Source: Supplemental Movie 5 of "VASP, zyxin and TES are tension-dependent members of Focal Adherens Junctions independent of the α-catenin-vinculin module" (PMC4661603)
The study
The authors use cultured human umbilical vein endothelial cells (HUVECs) and MDCK cells to ask which actin-regulating proteins are present at cell-cell junctions, and whether their presence depends on mechanical tension. They distinguish linear junctions, lined by parallel actin bundles, from punctate "focal adherens junctions", attached to radial actin bundles.

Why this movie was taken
It is one of a set in which different proteins are filmed while contractility is inhibited. HUVECs express zyxin-eGFP and mCherry-α-catenin, a constitutive junction marker. According to the text, cells were pre-treated with thrombin for 5 min to maximise focal adherens junctions; the Rock inhibitor Y-27632 (10 µM) was then added to release tension. Left: α-catenin; middle: zyxin; right: merge (α-catenin red, zyxin green). Live wide-field imaging, 60× objective, 37 °C. The printed clock runs from -6:00 to 13:30 min, with Y-27632 added at 0; 40 frames, so about 30 s apart. No scale given.

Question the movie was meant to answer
Does the distribution of zyxin relative to α-catenin at cell-cell junctions change after Y-27632 is added, and if so, how and when?

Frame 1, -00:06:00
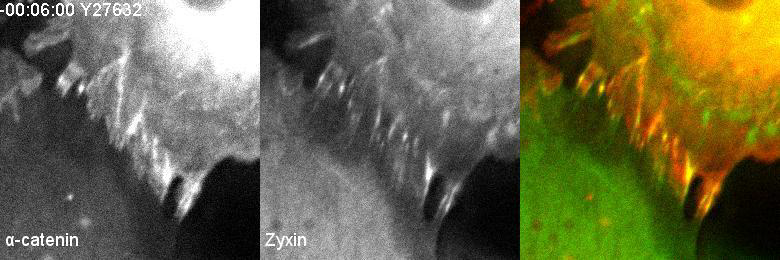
Two neighbouring endothelial cells are pulling on a shared junction, and the junction is in its tense, punctate state. VE-cadherin (not imaged here) joins the cells, and β- and α-catenin link it to actin, so α-catenin marks the adhesion whether or not it is loaded. Thrombin is known to activate RhoA and Rock, which drive myosin II to contract radial actin bundles that pull on the junction roughly end-on. In other work, zyxin gathers on strained actin at focal adhesions and stress fibres, where it brings in VASP and α-actinin to reinforce the bundles.

Here α-catenin forms a row of fingers aligned with the expected pull rather than one smooth line, and the cells have parted beside the last fingers, leaving a small gap between two still-attached bridges. Zyxin sits in narrow streaks on many of these fingers, but covers less of them than α-catenin does, perhaps only where actin bundles insert. Zyxin streaks away from the junction are probably focal adhesions or stress fibres. The cells express the markers unequally, the lower one having little α-catenin but much diffuse zyxin.

Y-27632 is still six minutes away. It will test whether zyxin needs Rock-driven tension to stay while α-catenin remains.

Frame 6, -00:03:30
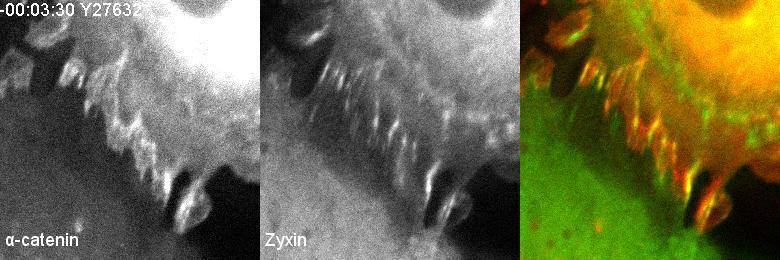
The cells are still pulling hard, and the junction is remodelling under load before any drug arrives. The gap beside the last finger has widened, and so has a second one further along: a narrow cleft, already present at -6:00 between the main row of fingers and the neighbouring contacts and open to free space at its outer end, now cuts deeper toward the lower cell. Thrombin-driven contraction is probably still prising the membranes apart where adhesion is weakest.

Zyxin does not leave during this remodelling. Its streaks stay on the fingers, and those at the end of the junction furthest from the outer bridge stand out more clearly. The last finger keeps a strong, elongated streak, as expected if zyxin is held on loaded bundles. Meanwhile the long α-catenin strand inside the upper cell fades along its middle while its two ends remain, so the junction is rearranging rather than static.

At the outer bridge, a nub appears by -5:30 and swells into a rounded flap rich in α-catenin, while the lower cell pushes out at the bridge's base. These are probably small actin-driven protrusions exploring free space, though a bleb is possible. Zyxin stays concentrated along the bridge, with little in the flap.

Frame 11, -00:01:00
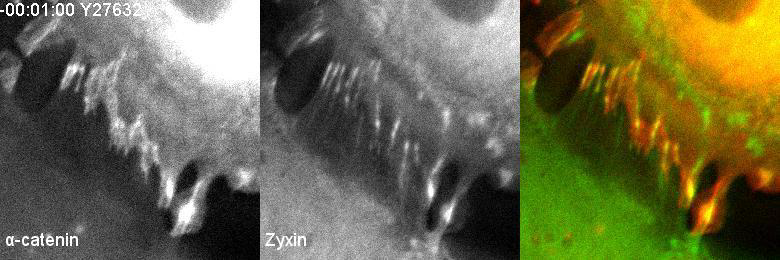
The cells are still contracting, and the junction is being drawn into straighter, more separate attachments. The gap between the main row of fingers and the neighbouring contacts grows steadily into a broad oval. The fingers bordering it narrow and line up in parallel, as expected if fewer contacts share the load.

Zyxin stays with these fingers as discrete streaks. Fainter zyxin lines continue past the α-catenin into the lower cell, probably along the radial bundles that pull from that side.

At the outer bridge, the flap largely folds back by -2:30, leaving a small skirt. α-catenin then condenses into a compact bright patch, and zyxin brightens at the same place. Adhesion and actin reinforcement probably build up there together, although membrane folding could add to the α-catenin signal. The bridge base also spreads toward the last finger, partly closing the gap between them.

Just before the drug, then, zyxin is not declining on its own.

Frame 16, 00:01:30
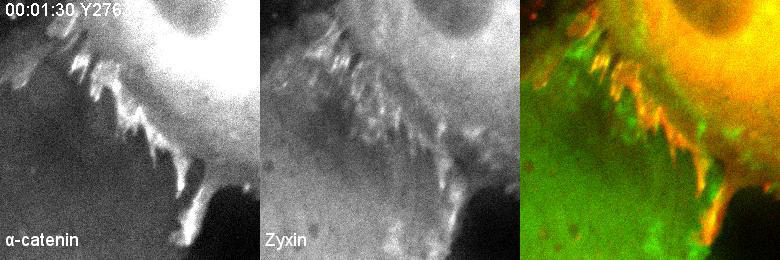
The cells lose tension almost as soon as Y-27632 arrives, and zyxin and α-catenin begin to part ways. Zyxin streaks on the fingers already look weaker at 0:00, so the drug probably reached the cells just before that frame. By 1:30 most have broken into irregular patches and zyxin's contrast along the old fingers is about a third lower, though short streaks persist beside the former oval gap. α-catenin's contrast is unchanged, so bleaching or focus loss affecting both channels is unlikely. In HeLa cells, myosin inhibition lowers traction within about 20 s, but zyxin leaves focal adhesions over 7-8 min after Y-27632 (PMC3767655); the first loss at this junction is faster.

The junction itself starts to relax: many α-catenin fingers shorten and merge into a thicker, zigzag band, while the outer bridge remains long.

The lower cell spreads at once. It fills the oval gap by about 1:00, extends along the outer bridge, and by 1:30 has pushed zyxin-rich cytoplasm into most of the small inner gap, leaving an α-catenin-poor window. Its zyxin-rich patches are probably ruffles, perhaps Rac-driven. From 1:00, zyxin patches just beyond the middle fingers overlie a faint α-catenin lobe, so the upper cell is probably also sending a thin sheet over or under its neighbour. None of these patches should be counted as junctional zyxin.

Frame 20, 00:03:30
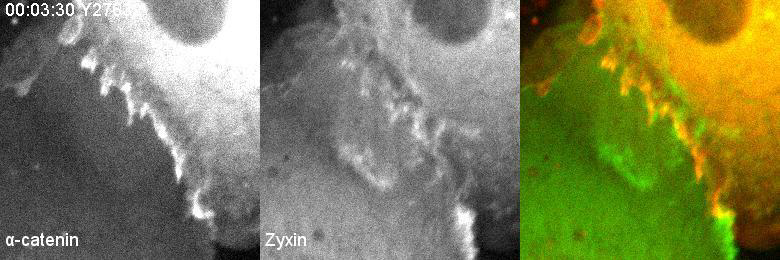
The junction keeps relaxing, and the upper cell now joins its neighbour in spreading. α-catenin persists, but its fingers shorten into small knots, the inner part of the junction straightens, and the outer bridge contracts into a compact knob. The last finger keeps zyxin at its tip until about 3:00, then is nearly bare. Zyxin still overlaps α-catenin in irregular patches mid-junction, so its loss is uneven and incomplete.

Meanwhile, zyxin patches beside the junction move away from it and, by 3:00 to 3:30, gather into a curved front within the lower cell's area. α-catenin shows no line at this front but is about a third brighter behind it than ahead of it, and this faint step moves outward with the zyxin. The front is therefore probably the edge of a thin lamellipodium from the α-catenin-rich upper cell, sliding over or under its neighbour. A wave that thickens the lower cell could also raise both signals.

The upper cell also pushes into free space from 2:30. The lower cell has closed the small inner gap by 2:00, and the upper cell covers the α-catenin-poor window left there by 3:30. A zyxin-rich edge on the lower cell brightens beyond the knob. Zyxin is probably redistributing to protrusive actin as loaded bundles disassemble.

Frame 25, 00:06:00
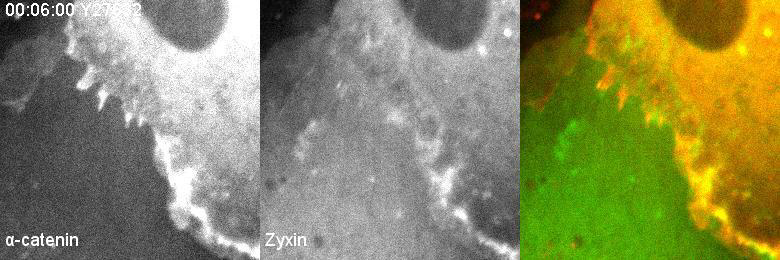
The two cells now build new contact while the old fingers stay largely without zyxin. Short α-catenin spikes persist in the original row, but the zyxin patches beside them flare at 4:00 to 4:30, then fade, leaving only faint spots by 6:00, when zyxin's contrast along the old fingers is about 60% below its pre-drug level. Adhesion therefore outlasts zyxin where tension was once highest.

Beyond the former knob, the upper cell spreads into free space and meets the lower cell's zyxin-rich edge. α-catenin appears there as a thin line at 4:00 and thickens into a continuous junction. Around the closed gap, α-catenin branches merge into a broad patch by 5:30, and a small flap pushes over the lower cell. Zyxin joins α-catenin at both sites, probably on protrusive, Rock-independent actin, although overlapping membranes could inflate both signals.

The curved zyxin front travels outward, splits into two arcs by 5:00 and largely dissipates. The faint α-catenin step keeps pace with it until about 4:30 and then blurs, while the area behind stays brighter in α-catenin. This still favours a sheet of the upper cell overlapping its neighbour, which stops advancing as zyxin leaves its edge, over an actin wave confined to the lower cell.

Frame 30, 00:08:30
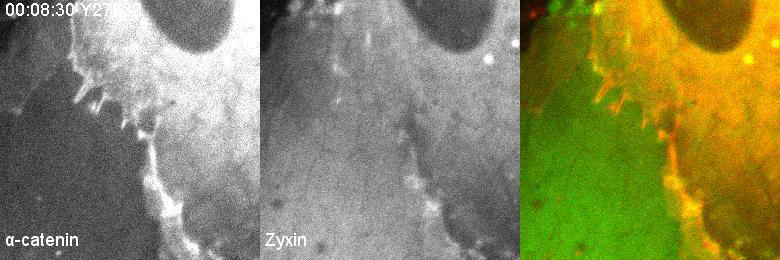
The new contact matures into a narrow, straighter junction, and zyxin drops out of much of it. The broad α-catenin patch at the closed gap thins to a line by 7:00, and zyxin fades there, leaving the upper stretch nearly α-catenin only by 8:30. Zyxin's earlier enrichment here was therefore transient, which fits an association with protrusive actin better than with stable adhesion.

Beside the line, the upper cell keeps pushing a thin flap over its neighbour, and the active site shifts along the contact toward its outer end. Zyxin and α-catenin remain together there, though overlapping membranes may still inflate both. The outermost junction moves out of view as the upper cell advances.

The old fingers keep slender α-catenin spikes with only occasional zyxin spots, so weak local loading may remain. The zyxin arcs disappear, while a zyxin-rich edge spreads into open space beyond the far fingers. Where the old and new junctions meet, both signals dim in a small spot but stay well above those of open space, so the cytoplasm there has probably thinned rather than a gap reopening.

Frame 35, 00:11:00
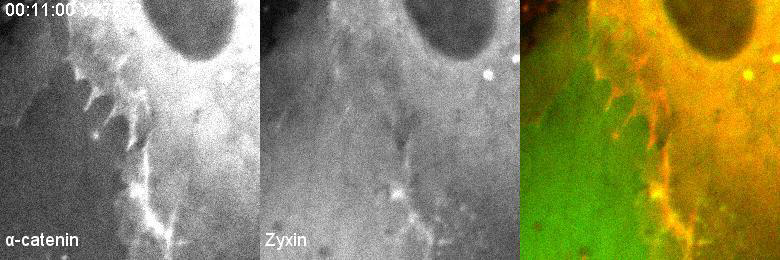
The relaxed cells keep remodelling their new contact through short protrusion cycles, and zyxin follows the cycles rather than the settled junction. The upper cell pushes a rounded flap over its neighbour at 9:00; it enlarges by 9:30 and collapses by 10:00 into a bright patch containing both proteins. A second flap appears further out at 10:00, swells by 10:30 and partly condenses by 11:00. At 9:30 a short branch carrying both proteins also runs from the outer contact into the upper cell, then shrinks within 30 s. Zyxin is faint in the thin flaps but strong at their bases and fold-back sites, though piled-up membrane would brighten both signals. In other endothelial cultures, Arp2/3-driven junctional lamellipodia lay down VE-cadherin plaques that cluster as the protrusion retracts (PMC5738342); these cycles resemble that. Between the active sites, α-catenin forms a thin line with little zyxin.

The old fingers do not simply smooth out. By 11:00 several are longer and slender, and α-catenin branches appear behind them, yet zyxin shows only a faint streak. Finger shape alone therefore does not bring zyxin back; these may be overlap remnants or weakly loaded strands. The dim spot persists without darkening to open-space level, as thin cytoplasm would. The edge beyond the far fingers stops advancing after 9:00 and begins to draw back.

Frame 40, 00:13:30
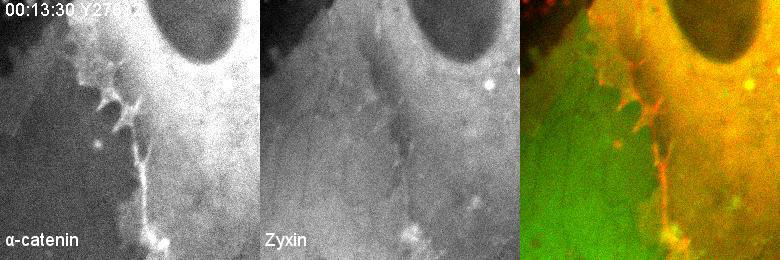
The contact settles into one continuous, relaxed junction that holds α-catenin with little zyxin. The last old finger links to the newer contact by about 12:30, leaving a forked line that is narrow and nearly straight by 13:30. The flap beside it thins and collapses by 12:00, and its zyxin spot disappears. At 13:00 α-catenin briefly swells on the line with a small zyxin spot, and both subside within 30 s. Zyxin remains clear mainly at the outer end, where another flap is active and membrane overlap may still add signal.

The remaining old fingers merge into a branched α-catenin network almost without zyxin; zyxin's contrast there is now about three-quarters below its pre-drug level, while α-catenin's has barely changed. A round α-catenin dot nearby shifts and changes brightness between frames, so it is probably a mobile vesicle rather than a fixed piece of junction. The dim spot lengthens into a strip behind the fingers but stays brighter than open space, as thin cytoplasm would. The edge beyond the far fingers retreats further, so spreading has reversed there even with Rock inhibited.

So zyxin's stable junctional pool probably needs Rock-dependent tension, whereas α-catenin's does not; protrusions recruit zyxin only transiently.

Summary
Endothelial cells hold together through cadherin-catenin adhesions, and contractile actin bundles pull these into fingers. From -6:00 to -1:00 the thrombin-treated cells pulled gaps wider between attachments, while zyxin stayed in narrow streaks on many α-catenin fingers, probably where loaded bundles insert. After Y-27632 at 0:00, most streaks broke up by 1:30, and the junction shortened into a zigzag of knots by 3:30 while α-catenin persisted. The cells stopped pulling and spread: the lower cell closed the oval gap by about 1:00 and the small inner gap by 2:00, and the upper cell advanced from about 2:30. Zyxin then appeared in protrusive edges and a travelling front with a faint α-catenin sheet behind it. From 4:00 the cells built new contact where the outer bridge had been, with zyxin and α-catenin together at first. By 8:30 zyxin had left much of this contact, returning mainly at active flaps. By 13:30 a narrow, nearly straight α-catenin junction and a branched remnant of old fingers remained, both with little zyxin. Adhesion thus outlasted the tension-associated zyxin pool.

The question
Yes, zyxin's distribution changes. It marks discrete streaks on α-catenin fingers from -6:00 to -0:30, without declining. The streaks weaken around 0:00 and mostly break up by 1:30. Zyxin's contrast along the old fingers falls by about a third by 1:30, about 60% by 6:00 and nearly three-quarters by 13:30, whereas α-catenin's changes little; ruffles beside the junction probably mask part of the loss between 1:30 and 5:30. The movie answers the descriptive question clearly for this junction. It only partly answers the causal one: there is one junction, no vehicle control and no tension measurement, and diffuse zyxin could hide a weak junctional pool. Fading thrombin cannot easily explain the loss within 1:30, since in HUVECs thrombin's Rock signal stays high for about 10 min and declines by 30 min (PMC4254100), but it could contribute later. Zyxin's stable enrichment probably requires Rock-dependent tension.

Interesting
1. A curved zyxin front crosses the lower cell's area from 3:00 and splits by 5:00, and α-catenin is about a third brighter behind it than ahead. This favours a lamellipodium of the upper cell overlapping its neighbour, although an actin wave that thickens the lower cell is not excluded. Confidence is high that it is real, moderate on its cause. Label the two cells' actin differently, image by TIRF, and inhibit Arp2/3.

2. Zyxin joins α-catenin at new contacts and collapsing flaps (about 5:30 to 11:00), then leaves as they settle. A tension-independent, protrusion-linked pool could help build junctions. Confidence is moderate, because stacked membrane could brighten both signals. Normalise to a membrane marker and test Arp2/3 inhibition or zyxin mutants.

3. α-catenin spikes persist, and some lengthen by 11:00, with almost no zyxin. Finger shape may therefore not report tension; these may be overlap remnants or weakly loaded strands. Confidence is moderate about the pattern, low about its cause. Image a VE-cadherin tension sensor with vinculin, and cut spikes by laser.

